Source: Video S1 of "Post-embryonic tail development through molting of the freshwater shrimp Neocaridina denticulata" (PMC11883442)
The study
The authors describe how the tail of this shrimp develops after hatching, using electron microscopy, sections, fluorescent staining and live imaging, and also provide a draft genome. A shrimp tail consists of a central telson and four uropods.

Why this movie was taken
It is part of the basic description of the tail in living, unlabelled larvae. One first-instar larva, commercially sourced stock with no genetic treatment, is kept in one well of a 96-well plate with about 300 µl of water and filmed in time-lapse on a Keyence BZ-X710 microscope. It is a single greyscale view with no fluorescent marker; the round border is the well. The larva is not glued down. No clock or scale bar is visible in the frames supplied, and the frame interval is not stated. About half of the frames are repeats.

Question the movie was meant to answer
What can be seen of the tail and its internal parts in a living first-instar larva, and does its appearance change during the recording?

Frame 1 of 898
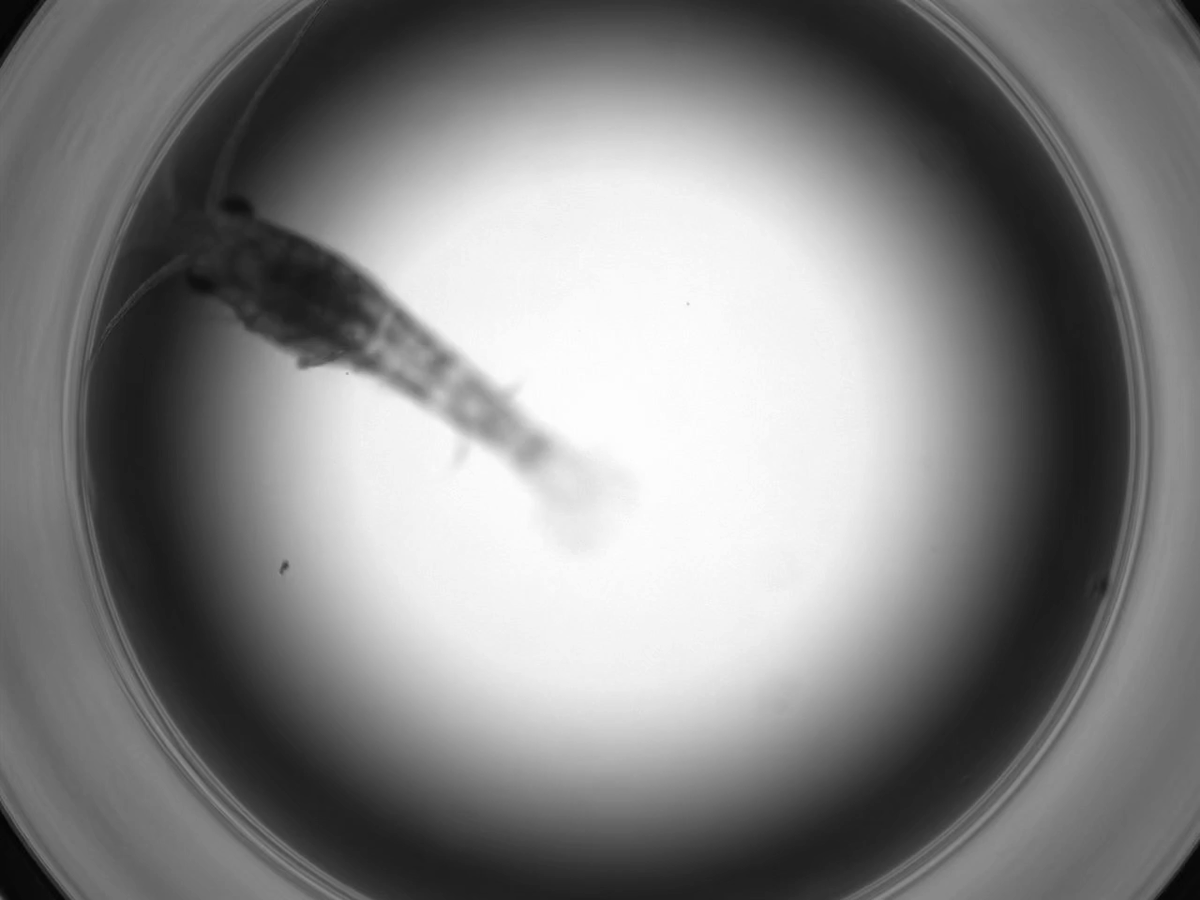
This first-instar shrimp carries a tail that does not yet look like the adult fan of one central telson and four uropods, which snaps forward when the abdominal flexors contract and drives the escape stroke. In a pandalid caridean that hatches as a zoea, the first two stages have a telson with no uropods, and free uropods appear at the third (PMC5740431). A similar release at a molt may apply here, because the rigid cuticle would confine new epithelium until it is shed. The recording asks how much of this can be followed in an intact, unrestrained animal, using only absorption and scattering by its tissues.

The larva now has its head near the well wall, antennae extended and both pigmented eyes visible, so it is seen roughly along its dorsoventral axis. No legs are spread and the whole body is soft, increasingly so toward the tail, so it is probably off the floor rather than standing. The cephalothorax is dark, probably from thick tissue, pigment, and gut or hepatopancreas with any remaining yolk. The straight, extended abdomen transmits more light between darker internal patches, and small lateral projections are probably pleopods. The thin tail absorbs little and appears as one pale, flared plate; with the tail out of focus, the absence of distinct uropods cannot show whether they are enclosed, folded or simply unresolved. One still cannot establish its molt stage.

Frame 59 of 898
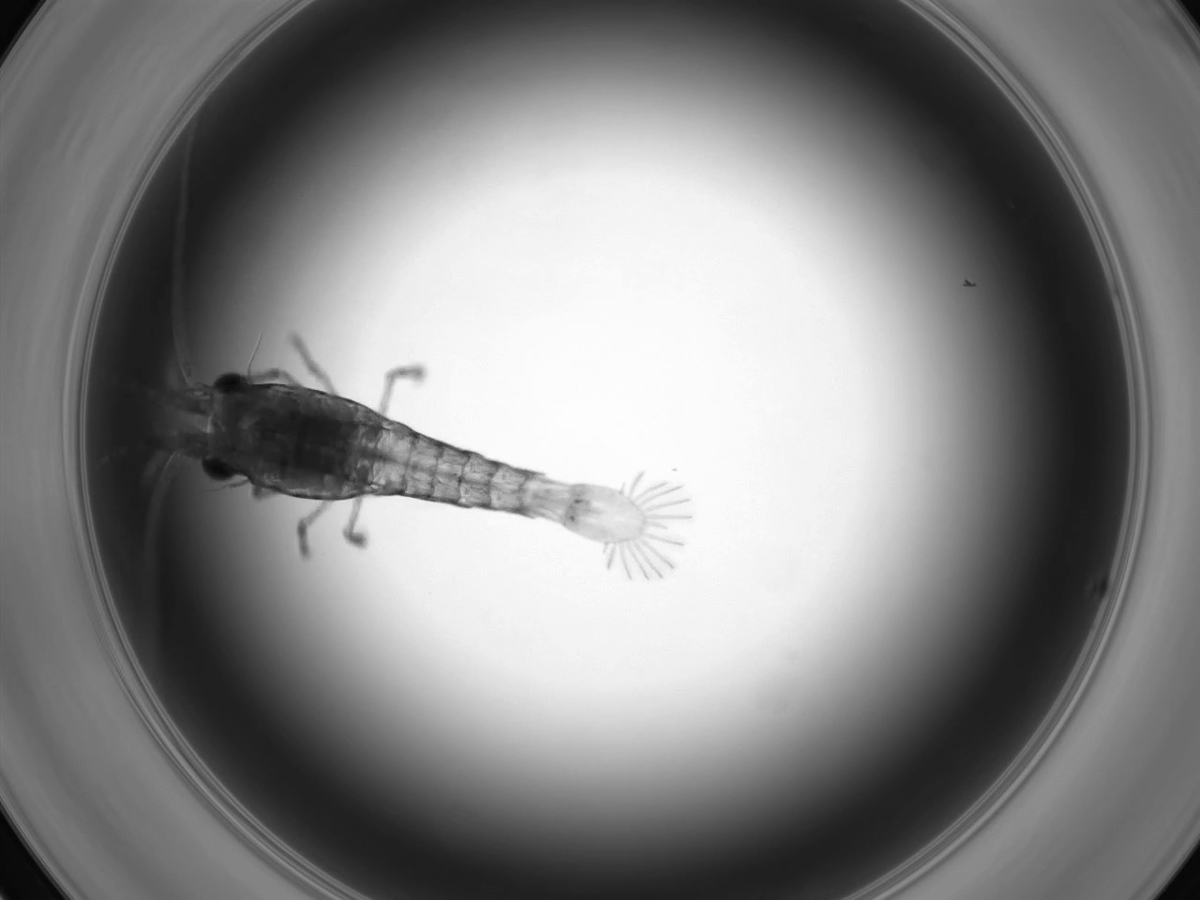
The larva is carrying a single tail paddle whose reach is extended by setae, and no free uropods stand beside it. With the tail in better focus, the telson appears as a pale, rounded plate edged by a radiating fan of about a dozen or more stiff bristles; the flare I described earlier was largely this blurred fringe. In small crustaceans, closely spaced setae drag water with them, so such a fringe can widen the paddle at little tissue cost. Each seta is a cuticular extension of epidermal cells, replaced at each molt. Small dark spots near the telson base are probably pigment cells, but nothing inside can be identified as a uropod bud.

The animal shuttles between the wall and open water, covering up to about a third of a body length backward between successive images. Fringed appendages extend from the abdomen in several separate bouts, supporting the pleopod reading and probably swimming, and lie tucked during the stands between; now its jointed legs are out, probably bracing it. The tail's form persists throughout, so its clearer appearance reflects focus and posture, not development.

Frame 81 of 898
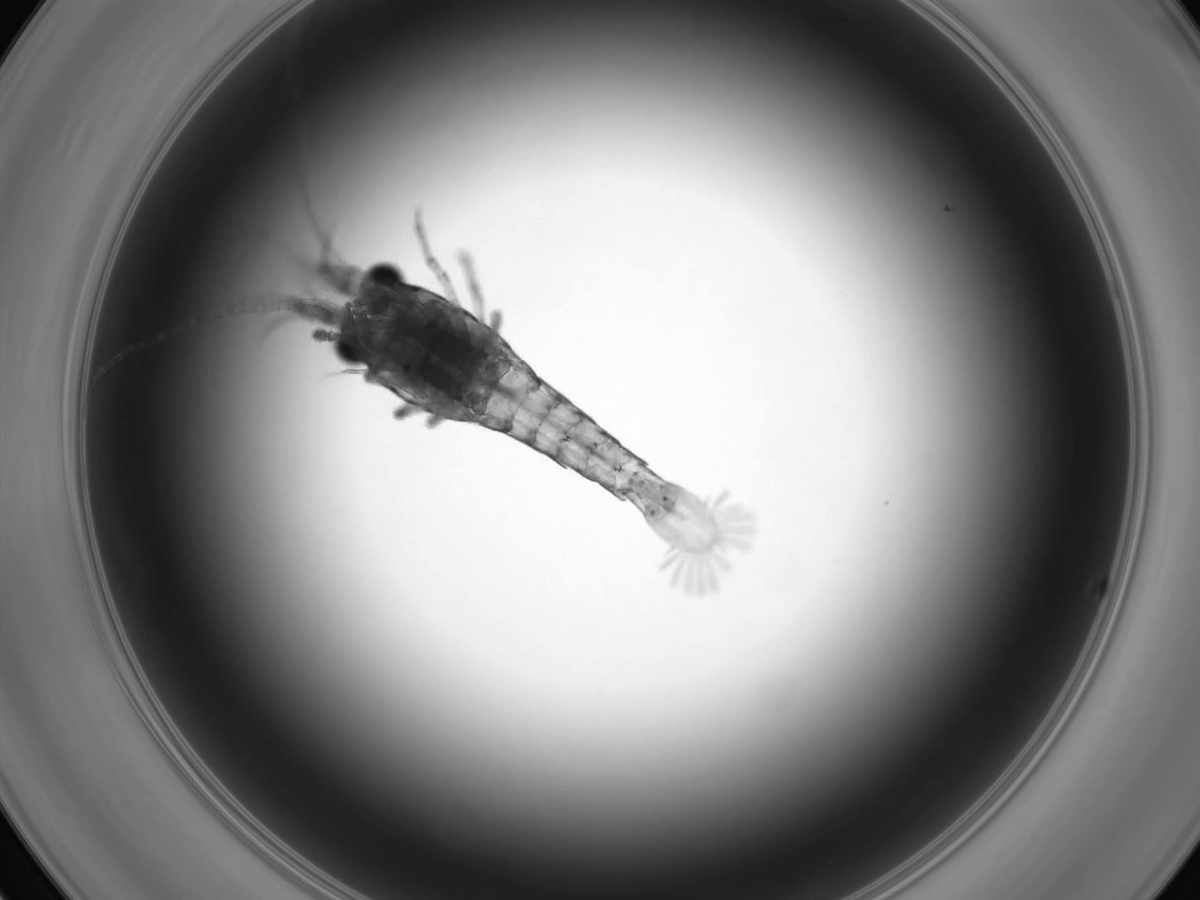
The larva is moving on its pleopods and legs while the tail trails as a passive plate. Fringed pleopods swing out from the abdomen at several moments and lie tucked beneath it at others, as the animal swings away from its earlier heading and shifts back and forth near the wall. In crayfish, rhythm circuits in the abdominal segments drive such strokes, each limb pair lagging the one behind it (PMC3240174), though these frames are too sparse to show their order. The abdomen stays nearly straight, so there is no sign of a flexor-driven tail flip, and the telson probably serves as a stabiliser.

When the pleopods spread, dark bands cross the translucent abdomen, so some patches I first called internal may have been limbs underneath.

At its sharpest, the telson shows fine marks just inside the setal bases. These may be setal sockets or tissue feeding each bristle; developing replacement setae are only a guess. The tail now looks fainter because it has lost focus, and its form is unchanged.

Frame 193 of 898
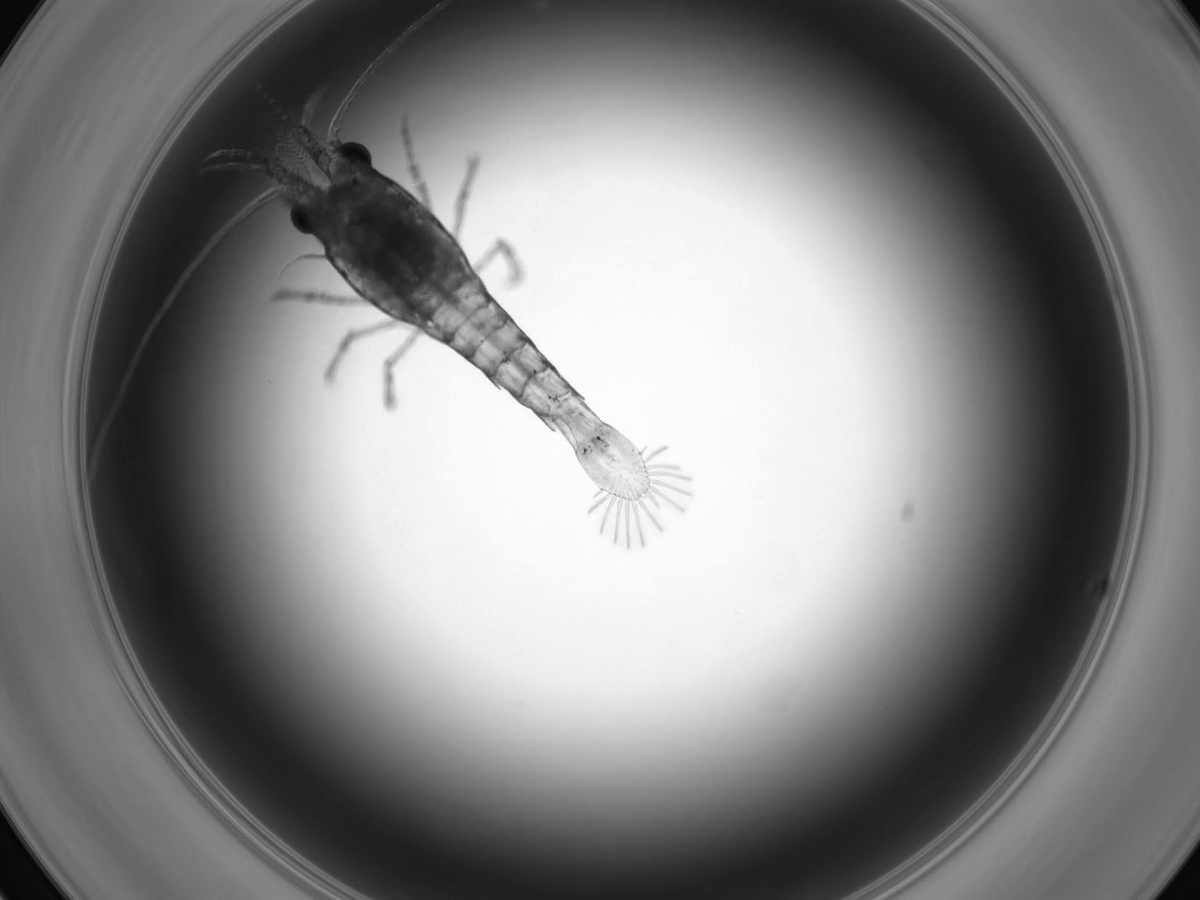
The larva is alternating short swims with spells of standing on its legs, and the tail stays the same single paddle. At one point head, abdomen and telson all blur together, so the animal probably rose off the well floor; the splayed legs are not visible then and dark bands cross the abdomen, as when the pleopods spread. It later settles back, legs out and abdomen pale. The long antennae swing backward and then apart, probably feeling for the wall.

In the sharper views, fine lines inside the telson converge from the setal bases toward its middle. This strengthens the case for tissue running to each seta, such as epidermal cords or sensory processes. In premolt crustaceans, replacement setae form sunk inward beneath the old ones, so these lines could be new shafts, but nothing here lengthens or retracts to show it. The pigment spots keep their place at the telson base, and no uropod outline is resolved.

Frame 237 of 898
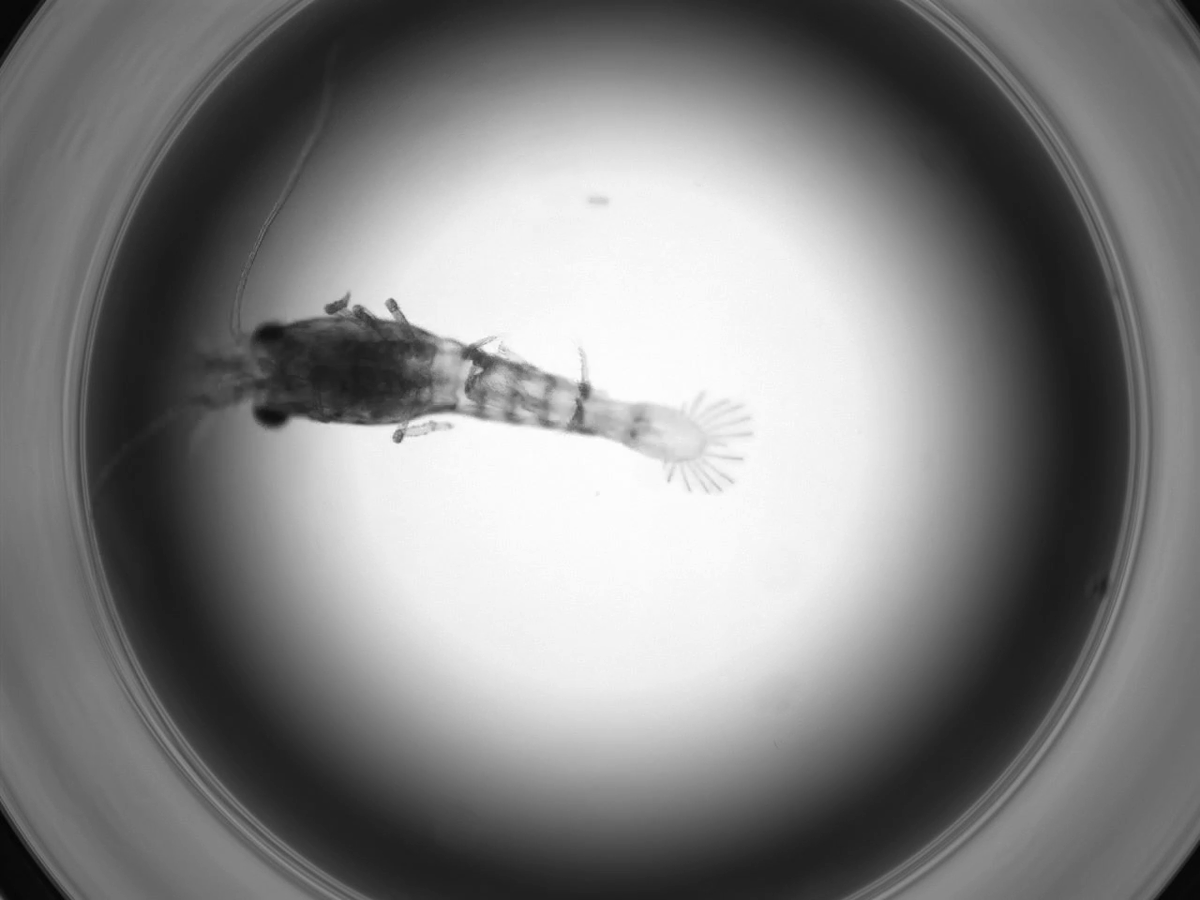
The larva is switching its pleopods in and out of use, and its heading swings as it does. While it stands with legs spread, the pleopods stay tucked and the segmented abdomen looks pale. When they project, dark limb bases cross the abdomen; the body swings toward a new heading, returns, then swings again. My clean split between swimming and standing was too simple, because the legs sometimes remain splayed while the pleopods are out.

The pleopods now show mostly along one flank, so the body has probably rolled, though uneven strokes could add to this. Front and rear limbs sit at different angles, which would fit the tail-to-head wave known in other shrimps, but single snapshots cannot show a wave. The legs look short and blunt, probably pointing along the line of view as the animal tilts.

The telson keeps its setal fringe and basal pigment spots throughout; its present faintness is focus loss, with no sign of molting.

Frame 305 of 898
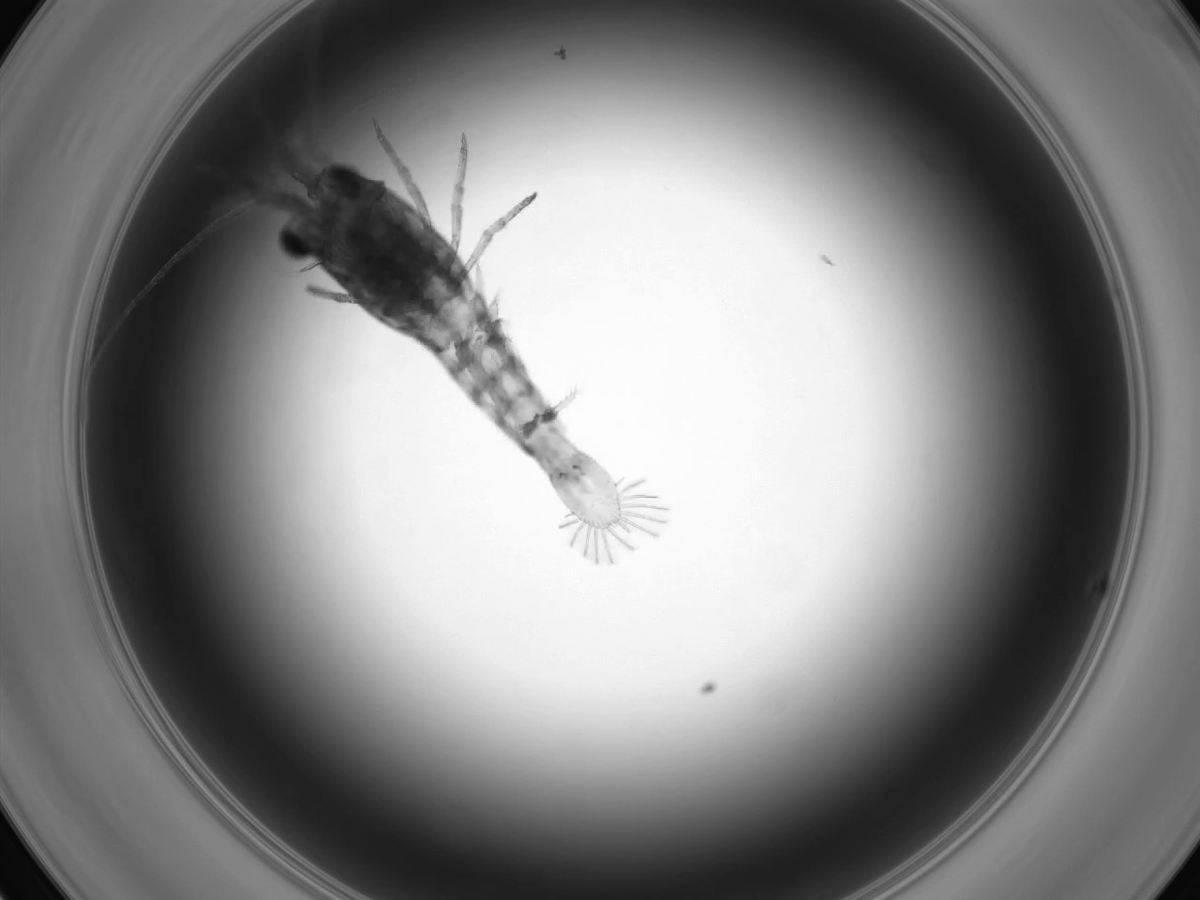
The larva breaks its swimming with a long stand, adjusts its legs, then sets off again. It first rolls, with one eye hidden by the carapace, then levels out. Through most of the interval its trunk hardly moves and its pleopods stay tucked, yet individual legs fold and shift on both flanks. So the thoracic legs can be repositioned without the pleopods and without moving the body, probably small steps or probing of the floor.

By the end it has swung to a new heading and rolled again: one eye overlaps the carapace, the legs trail along one flank, and fringed pleopods project there. The darkest band across the rear abdomen runs straight into a projecting pleopod, strengthening the limb-base reading; the paler checkering could also include muscle.

The telson, now sharp, again shows a row of fine marks along its margin where the setae attach, which fits sockets. Its single-plate outline and basal pigment spots are unchanged, so this bout brings changes in posture, not visible tail development.

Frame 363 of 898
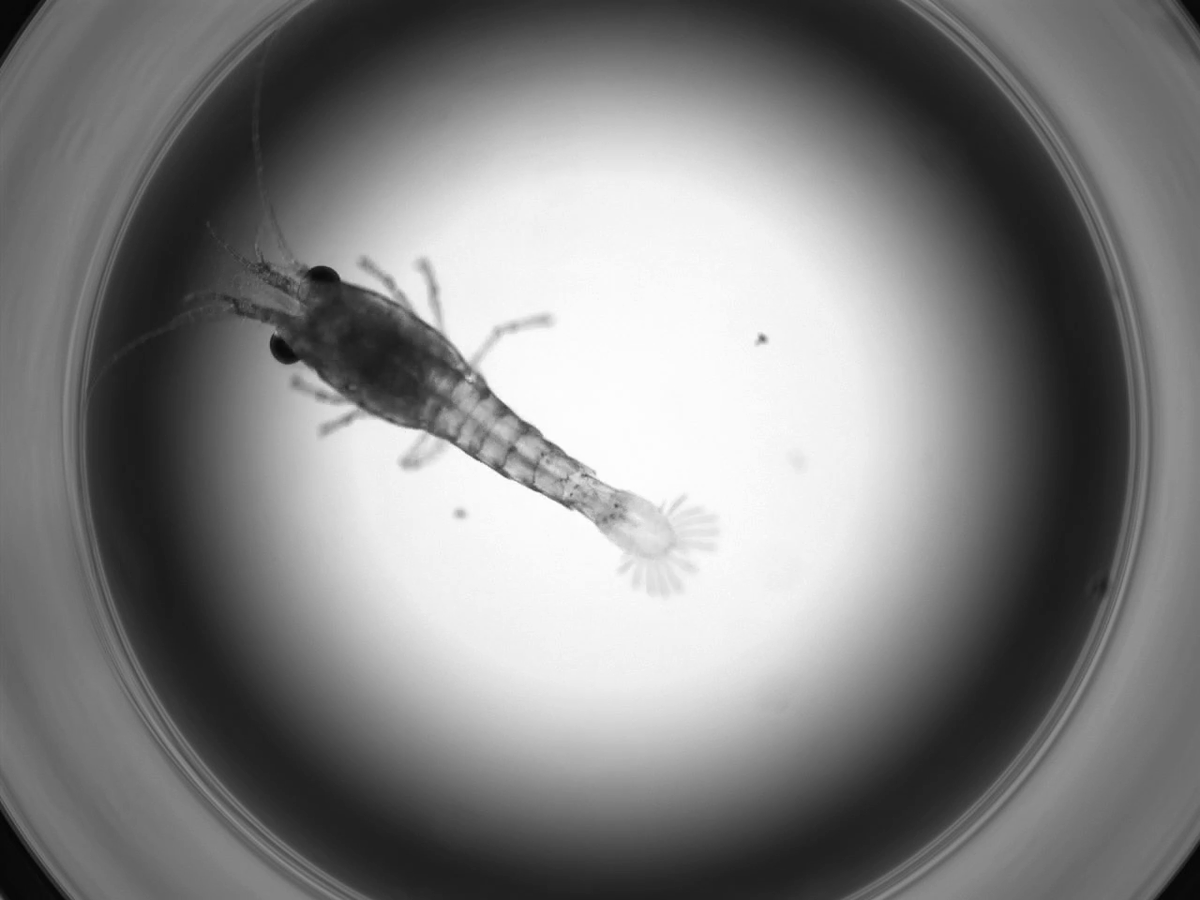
The larva is rowing with left and right pleopods together, which clears up the one-sided strokes I described earlier. When it lies level, one pair projects from both flanks as a bar across mid-abdomen; later a rear pair does so while limbs further forward are bunched beneath the body. Paired limbs thus seem to move in phase while segments differ, as expected if each abdominal ganglion drives its own pair with a lag, though the wave's direction remains unseen. In between, it rolls sharply, showing the pleopods as a cluster on one side, then rights itself.

The tail sometimes blurs while the head stays sharp, so the abdomen is probably pitching up or down, perhaps as trim.

It ends standing farther from the wall, pleopods tucked. Thin, regular lines then remain across the abdomen, probably segment borders. The pigment spots extend onto the last abdominal segments, beyond the telson base I gave. The telson is still one plate.

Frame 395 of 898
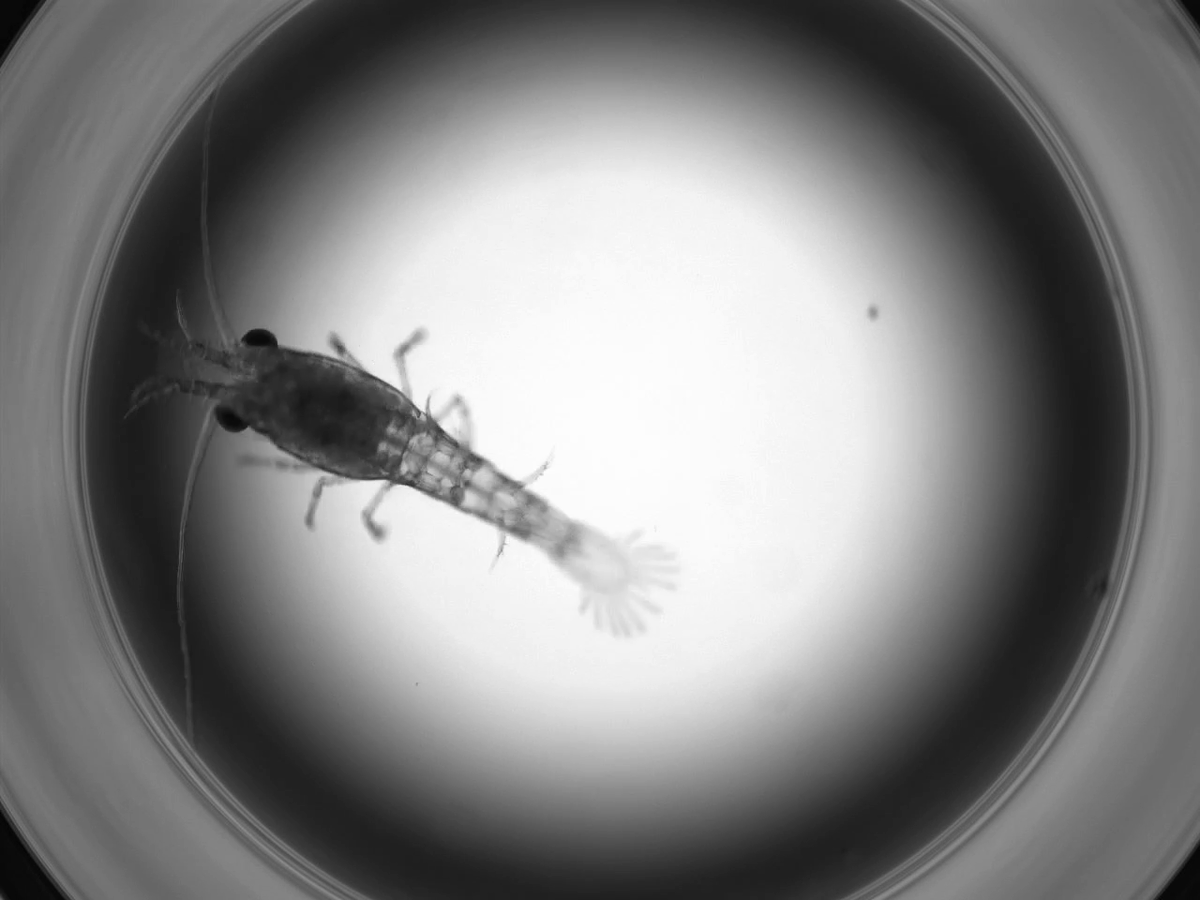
The larva spends most of this interval on its thoracic legs, pleopods tucked or only faintly showing, and then resumes paddling. The legs refold between views while the body edges toward the wall, backs off and swings its heading, so this bout probably mixes stepping with small pushes. One long antenna repeatedly sweeps back along the flank and forward again; held out to both sides, the pair could sample the wall by touch.

With the pleopods tucked, a thin darker line can be followed along the midline of the abdomen, crossing the segment borders. It is probably the hindgut, though the ventral nerve cord or a seam between left and right muscle blocks could look similar.

At the end, a pleopod pair projects from both flanks of the rear abdomen, supporting paired strokes, and dark bands return across the front segments. The tail blurs while the head stays sharp, again suggesting pitch. The telson keeps its single plate, setae and basal pigment.

